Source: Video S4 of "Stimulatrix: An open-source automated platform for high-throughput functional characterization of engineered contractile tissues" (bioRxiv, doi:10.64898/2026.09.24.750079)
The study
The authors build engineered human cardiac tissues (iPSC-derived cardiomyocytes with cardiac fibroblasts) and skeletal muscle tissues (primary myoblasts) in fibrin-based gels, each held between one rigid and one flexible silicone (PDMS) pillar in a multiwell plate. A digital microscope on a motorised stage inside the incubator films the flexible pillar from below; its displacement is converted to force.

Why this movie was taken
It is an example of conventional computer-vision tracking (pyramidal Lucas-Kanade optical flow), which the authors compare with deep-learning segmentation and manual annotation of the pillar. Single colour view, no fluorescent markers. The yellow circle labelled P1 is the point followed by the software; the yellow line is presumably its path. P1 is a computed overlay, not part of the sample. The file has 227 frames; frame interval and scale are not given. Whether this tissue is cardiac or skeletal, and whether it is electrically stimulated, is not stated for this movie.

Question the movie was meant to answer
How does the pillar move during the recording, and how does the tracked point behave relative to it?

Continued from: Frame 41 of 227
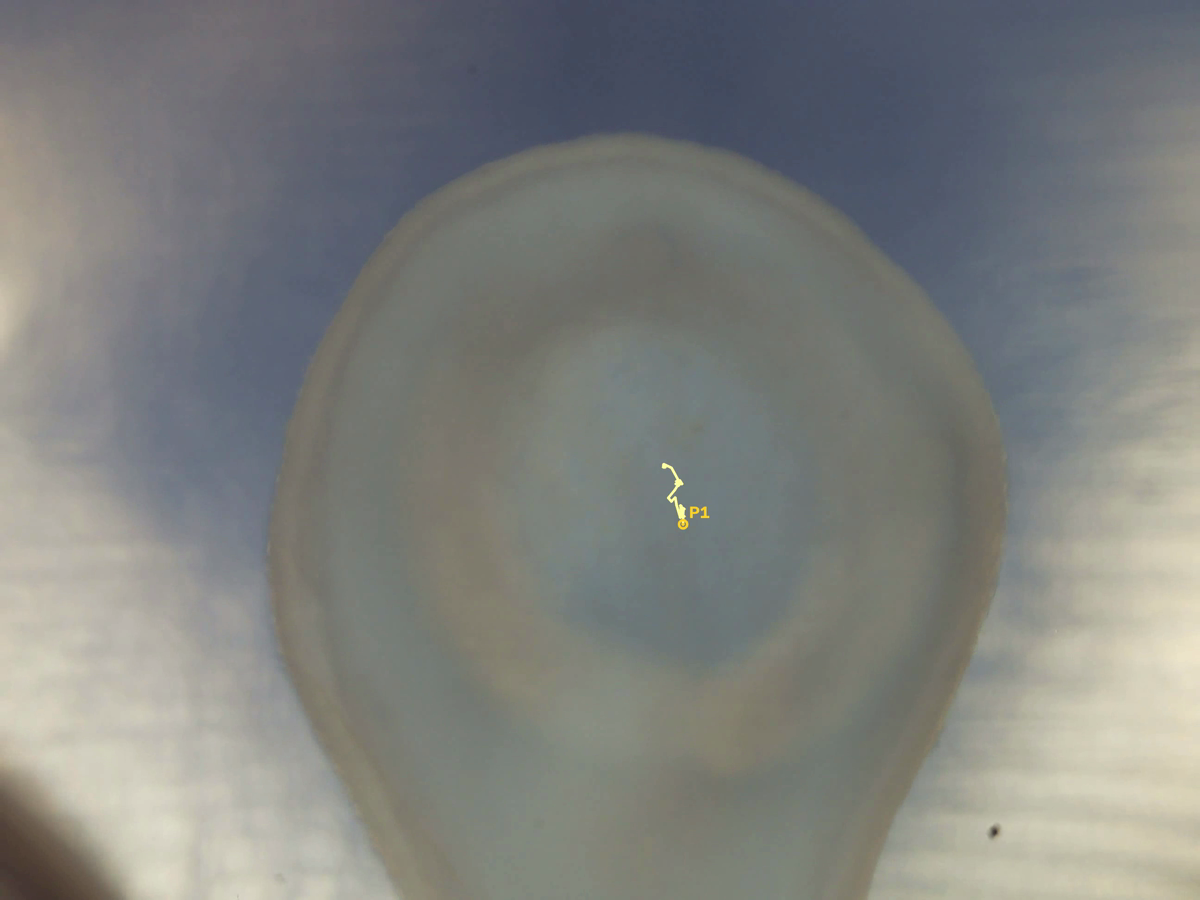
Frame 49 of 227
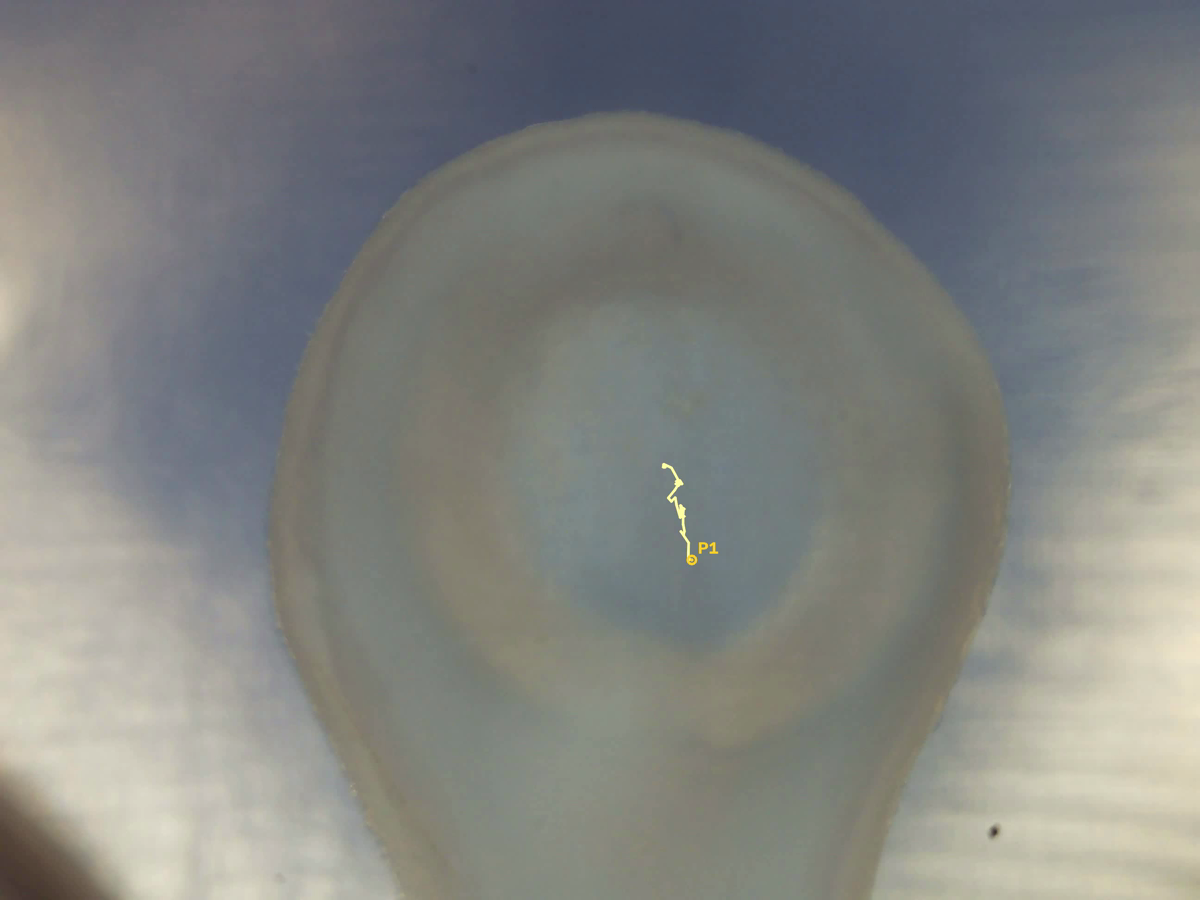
The tissue completes its second twitch and returns to a near-stationary state. Its far edge and pale disc travel shaftward by a further third of the whole pull at frame 42, turn at a brief peak at 43, are already recoiling at 44, move fastest between 44 and 46, then slow and settle by 48–49. The turn probably marks momentary balance between cross-bridge force and the bent pillar, with no sustained hold; as calcium falls and cross-bridges detach, elastic recoil takes over. Onset to rest takes about nine frames, and the pull is as large as the first, so the muscle repeats its contraction cycle consistently, though pacing remains undecided. The margin is as soft at the slow turn as during the fast strokes and sharpens as the tissue returns, favouring defocus from pillar bending over motion blur.

P1 moves a little with the final pull, but then runs shaftward as the cuff recoils the opposite way, by about three quarters of that distance, and stays there. This repeats the wrong-way error of the first relaxation, so the slip looks systematic, possibly because refocusing alters the faint texture. Read as force, relaxation would appear as a second, sustained contraction.

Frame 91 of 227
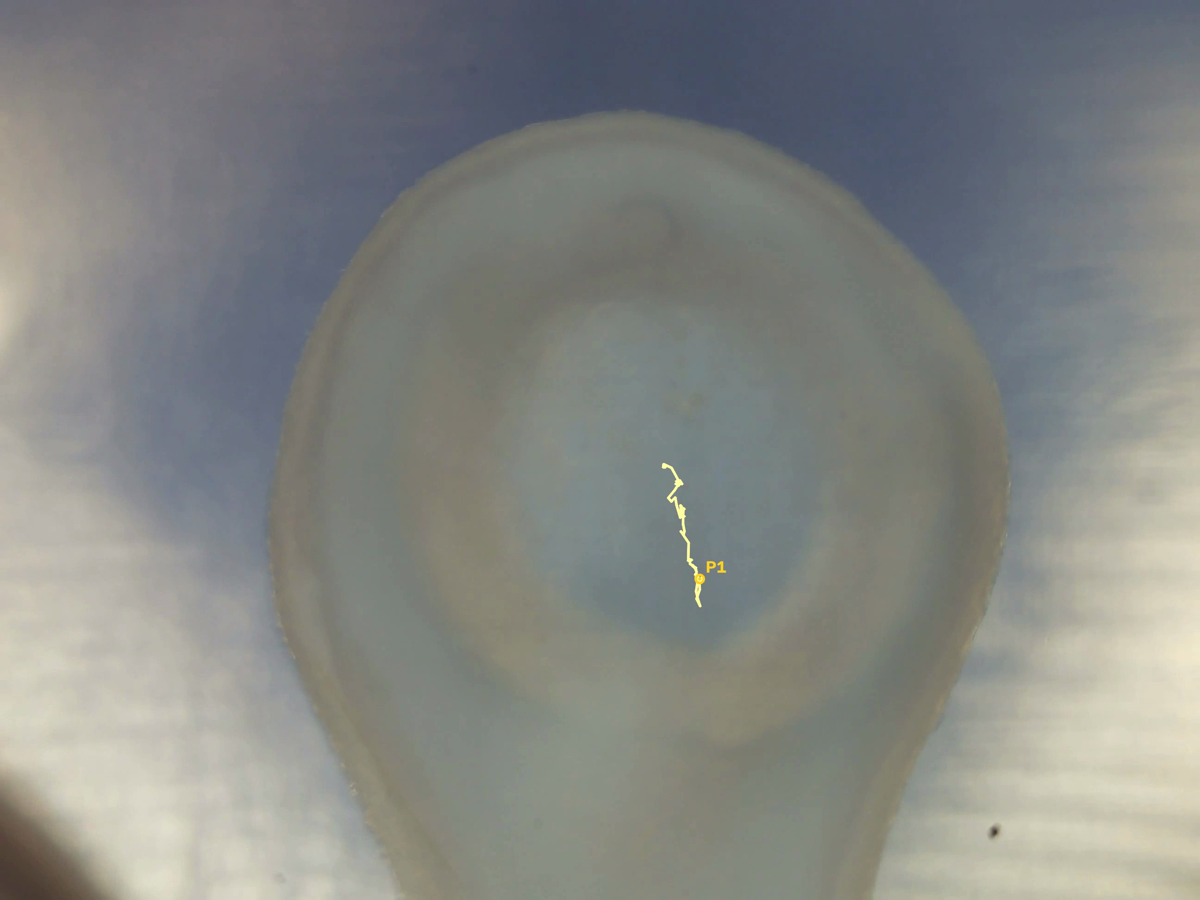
The muscle stays quiet for an unusually long time, twitches once, and returns to the same resting geometry it had at frame 49, with no visible gain in passive tension or loss of grip on the pillar. It does not move from 49 to 76, starts to pull at 77, is furthest shaftward at 80–81, has recoiled more than halfway at 83 and is almost at rest by 85. This twitch is as large and brief as the earlier ones, so the pause did not weaken activation or relaxation.

Its onset comes 38 frames after the last, against 23 before. A beat expected near 62 never came, and the pause, about 1.65 normal intervals, is too short for one missed beat on a fixed clock. This weakens steady pacing and favours a spontaneous rhythm that can pause, although uneven frame capture could mimic it.

P1 creeps shaftward by about half a twitch-length while the muscle rests, slowing by about 75. It then covers 60–70% of the pull and recoils in the right direction, so its wrong-way slip during relaxation is not systematic, as I had suggested. Its total offset is now about three times this twitch's displacement, a false load the tissue did not generate.

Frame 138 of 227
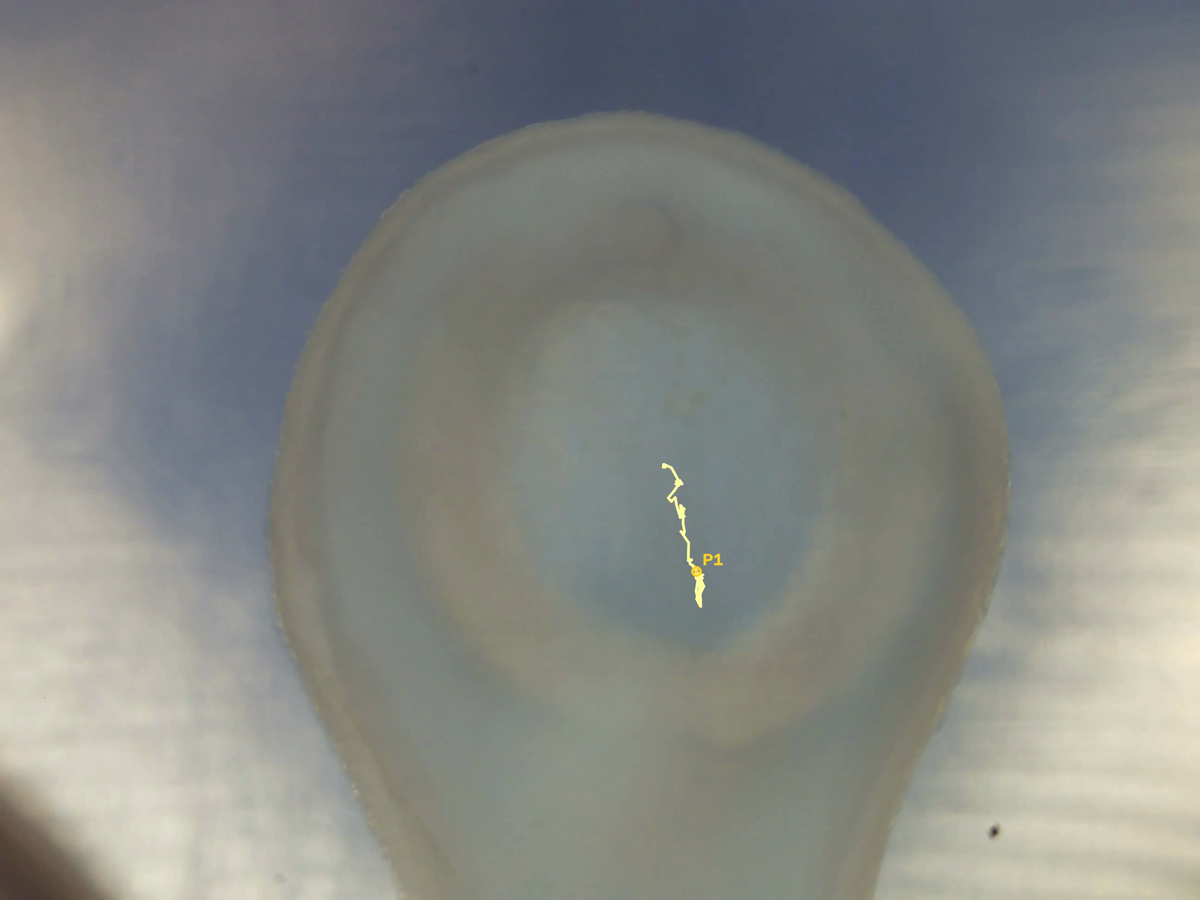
The muscle twitches twice in this stretch and keeps its contractile and passive state. It starts to pull near 99–100, is furthest shaftward at 103 and is at rest by 109; it pulls again from 122, peaks at 126, has nearly recoiled by 130 and is at rest by 132. Both pulls are as large as before, and the cuff comes back to the geometry of frame 91, with no sign of creep, failing relaxation or a loosening grip on the pillar. Activation and calcium removal therefore probably still run their full course, leaving a long rest between twitches.

The onsets at 77, 99–100 and 122 are again about 23 frames apart, the interval of the first two twitches. The long quiet before 77 was thus an isolated pause in an otherwise regular rhythm, and the next beats kept the old interval. A spontaneous pacemaker that pauses fits this, but altered pacing remains possible.

P1 covers 70–75% of each pull and returns. Its path has thickened as it retraces the same stretch, and its resting point has backed up slightly, so drift has stalled, possibly because the nearby disc margin offers firmer gradients. The old offset persists, still nearly three twitch-lengths of false load.

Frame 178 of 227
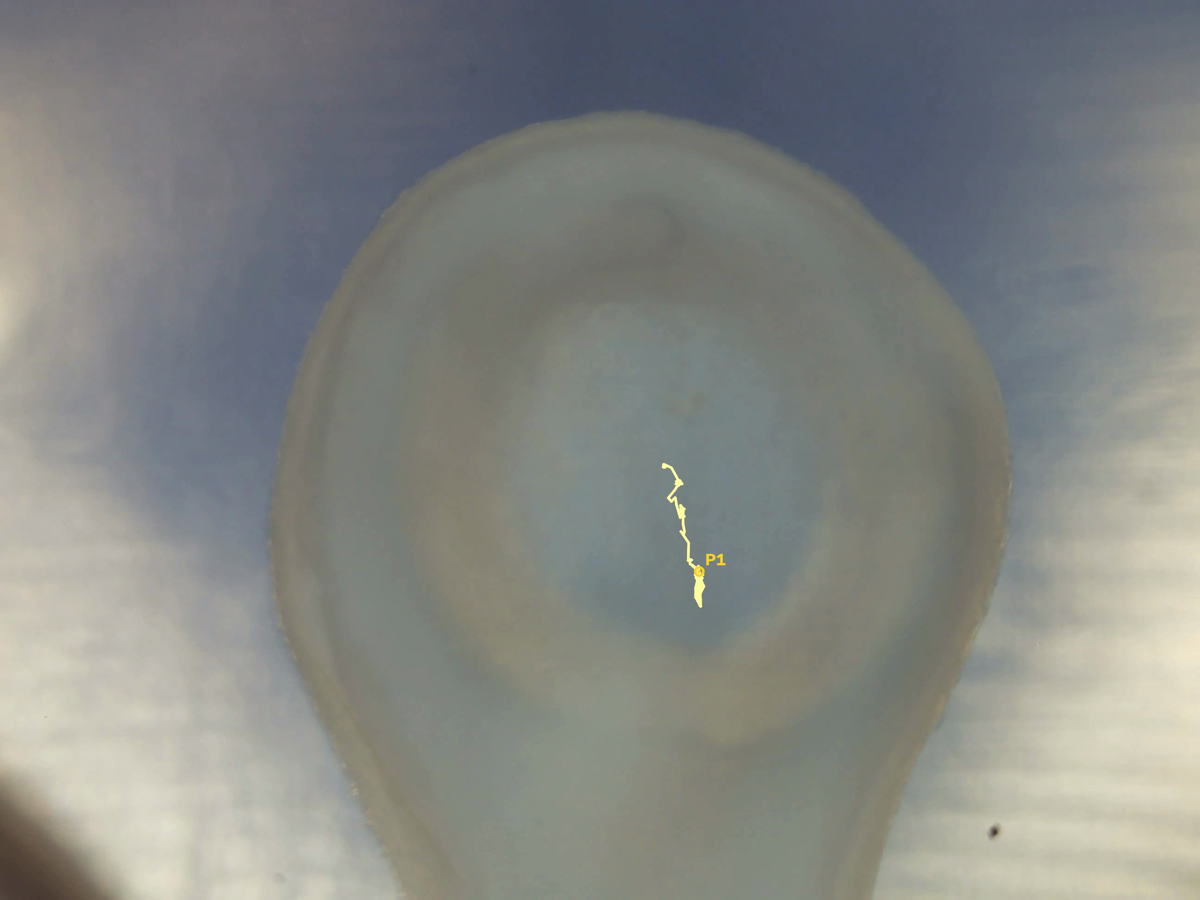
The muscle twitches twice more at its regular interval and keeps the same resting length and passive tension it had at frame 138: the cuff's margin, flanks and pale disc return to the same places, so there is no resolvable creep, residual contracture or loss of anchorage. The first twitch starts near 144, peaks at 148 and is over by 154. The second starts at 167, peaks at 171, has recoiled about halfway by 173 and settles between 175 and 178. Their size and brevity match earlier twitches, so activation and relaxation show no visible fatigue.

The onsets keep a spacing of 22–23 frames, which now holds for four intervals in a row since frame 77. Such steady timing supports a single dominant trigger exciting the whole tissue, without separating pacing from a spontaneous rhythm.

P1 follows about 60% of the first pull and 70% of the second, and returns each time. Its retraced path is wider, and its shaftward extreme and resting position barely change. It now reports twitches reproducibly, though underestimated, from an almost unchanged false baseline.

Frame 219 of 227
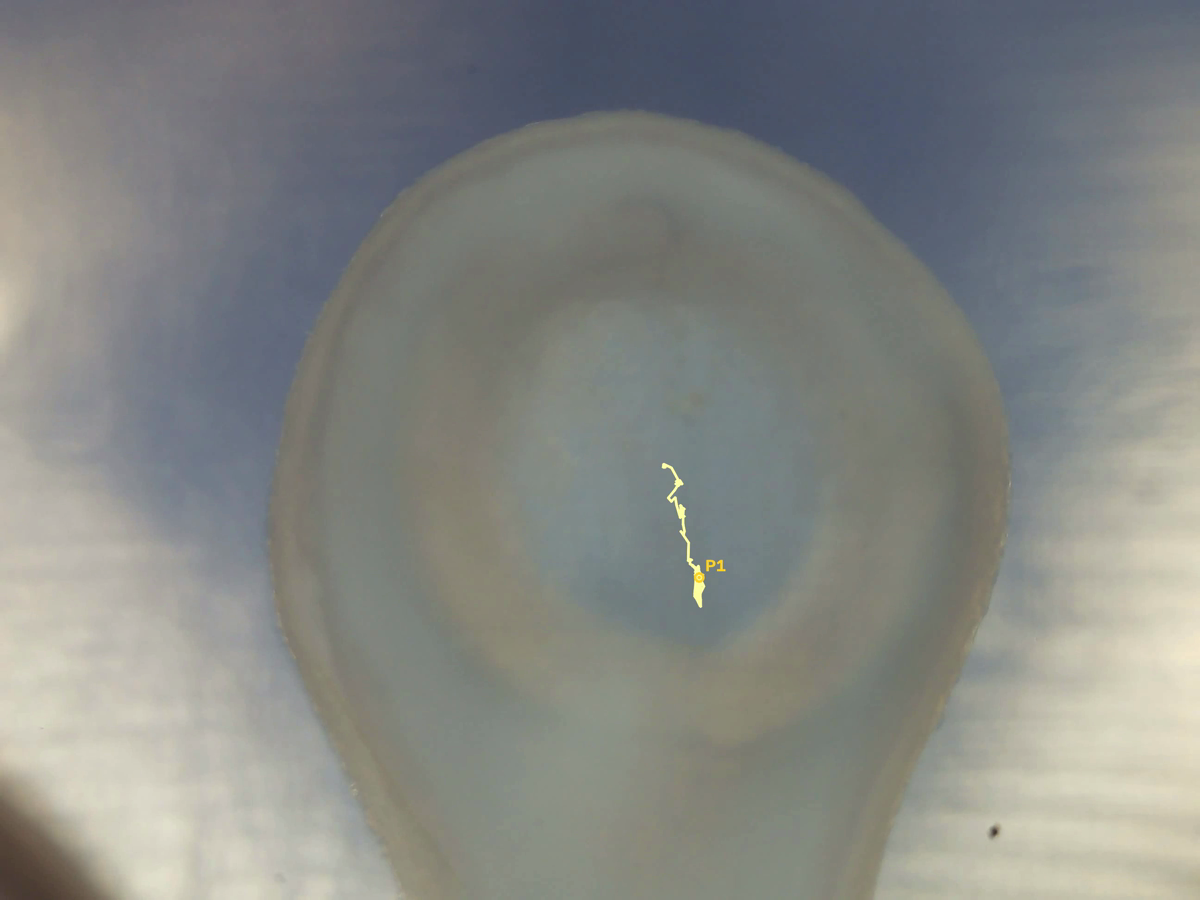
The muscle twitches once more and then enters another long quiet. The far edge and disc start shaftward near 190, 23 frames after the last onset, reach the usual extent at 193–194, are still slightly shaftward at 197 and are home by 200. The cuff's far edge, both flanks and the pale disc then match frame 178 closely, so resting tension, anchorage and pillar recoil show no resolvable change. The tissue rests from there through 219.

That quiet breaks the run. After five regular intervals the next onset was due near 213, yet no pull appears in any frame by 219, 29 frames after the last onset. This resembles the earlier long pause. A spontaneous pacemaker that pauses again gains weight over steady pacing, though uneven frame capture or changed pacing could look the same. The preceding twitch gave no warning in size or relaxation.

P1 follows about two thirds of the pull and returns. It then rests a few pixels farther shaftward, creeping slightly within the limits of its worn path, so the large false baseline persists.

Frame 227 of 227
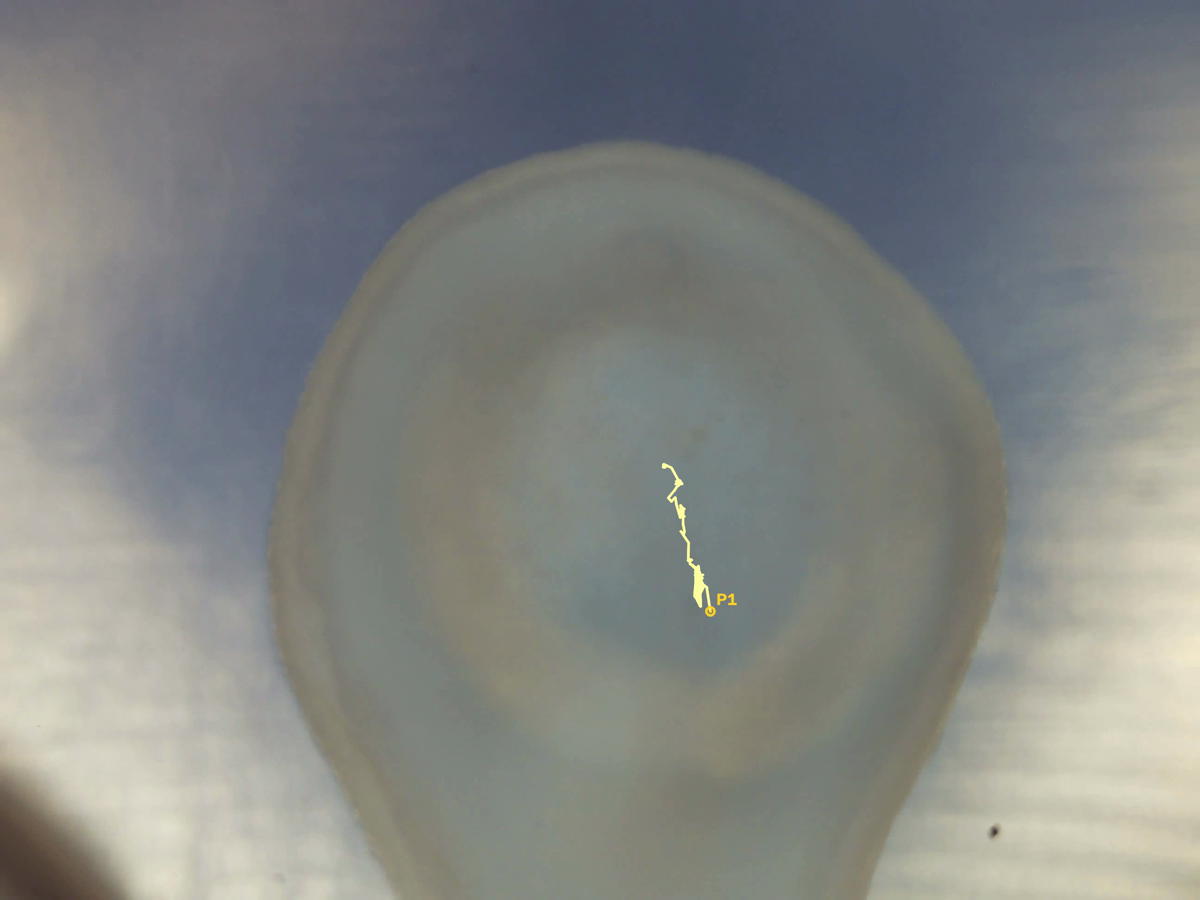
The muscle ends the recording in a new contraction. It rests through 224, then its far edge, pale disc and faint speck start shaftward at 225 and are still moving fast at 227, as the myocytes probably activate nearly together and bend the pillar. The pull has reached about three quarters of the size of earlier twitches, on the same rising course, so the long quiet was not exhaustion, failed excitation or lost anchorage. Its peak and relaxation fall beyond the movie.

The onset comes 35 frames after the one near 190, about 1.5 of the usual 23-frame intervals, so this second pause is close in length to the first. A regular spontaneous rhythm with occasional pauses is favoured, but changed pacing or uneven capture remains possible.

P1 covers nearly all of the speck's shaftward travel this time, correcting my impression of a reproducible underestimate. It also swings sideways more than the speck, leaving its worn path and passing its former limit. Its fidelity therefore varies between twitches, and the false baseline, nearly three twitch-lengths, still sits beneath the signal: it detects contraction, but its absolute position is no reliable measure of force.

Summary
An engineered muscle tissue pulls on a flexible pillar in brief, all-together twitches and relaxes fully between them. Cells and matrix hold steady passive tension. During activation, calcium presumably rises, cross-bridges shorten the sarcomeres and bend the pillar shaftward, then elastic recoil restores it. The movie opens on the last few frames of a relaxation, and the cuff then rests until about frame 15. Full twitches peak near frames 20, 43, 80–81, 103, 126, 148, 171 and 193–194, with a ninth starting at 225 and cut off by the end.

Each complete twitch lasts about nine frames and is equally large, to within about 4%. Most peaks fall about 23 frames apart, including six in a row from 80 to 194; the opening tail fits a twitch one such interval before frame 20. Gaps of about 35–38 frames precede the twitches at 80 and 225. Resting position hardly changes, so neither creep, contracture nor lost anchorage is evident. Tissue type and pacing remain unresolved.

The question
The pillar, seen end-on as the wide circle around the pale disc, moves shaftward with the cuff and returns to one baseline; frames 16–25, 39–49 and 122–132 show whole cycles. The authors' model outline of the same recording (Video S5) gives nearly the same displacement in each twitch and a steady resting position. P1 detects contraction but tracks it poorly. It drifts at rest by frame 6, runs the wrong way during recoil at 22–23 and 44–46, and creeps until about 75. Thereafter it follows each twitch from a fairly stable but false baseline, nearly three twitch-lengths off, usually covering 60–75% of the motion and nearly all of it at 227. Twitch timing is therefore usable, while absolute force is not. No calibration is given for this movie. If the settings shown for similar recordings in Video S3 apply (20 frames per second, 0.524 pixels per µm at 2592 pixels wide, 6.14 µN/µm), twitches come about every 1.1 s and reach roughly 165 µm and 1 mN, and P1's offset is a false load of nearly 3 mN.

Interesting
1. Two long pauses flank a regular run. They are about 1.5–1.7 normal intervals, so one missed beat on a fixed clock fits poorly. Another tissue in Video S3 (recording A) shows similar pauses in its force trace. A pausing spontaneous pacemaker would favour cardiac tissue, but altered pacing or uneven capture could also explain them. The gaps are clear, their cause is not. Test with frame timestamps, a stimulus log and calcium or voltage imaging.

2. The far edge and the speck in the disc travel nearly equal distances (compare 138 with 126), so the cuff seems to move almost as one body with the pillar. Active shortening may lie mostly in the shaft, with the cuff acting as an anchor. Confidence is moderate, since the shaft is mostly out of view. The shaft side seems to lead the far edge by about half a frame, but the lead grows steadily along the camera's rows, so line-by-line readout probably explains it. Test with beads along the tissue, sarcomere staining and a global-shutter camera.

3. The margin softens in the pull (41, 227) and sharpens at rest, and it is as soft at the turn as during the fast strokes. The pillar may tilt, or the tissue may shift along the optical axis, which could bias force calibration. Defocus is likely, its source uncertain. Test with side-view imaging and fast focal stacks.

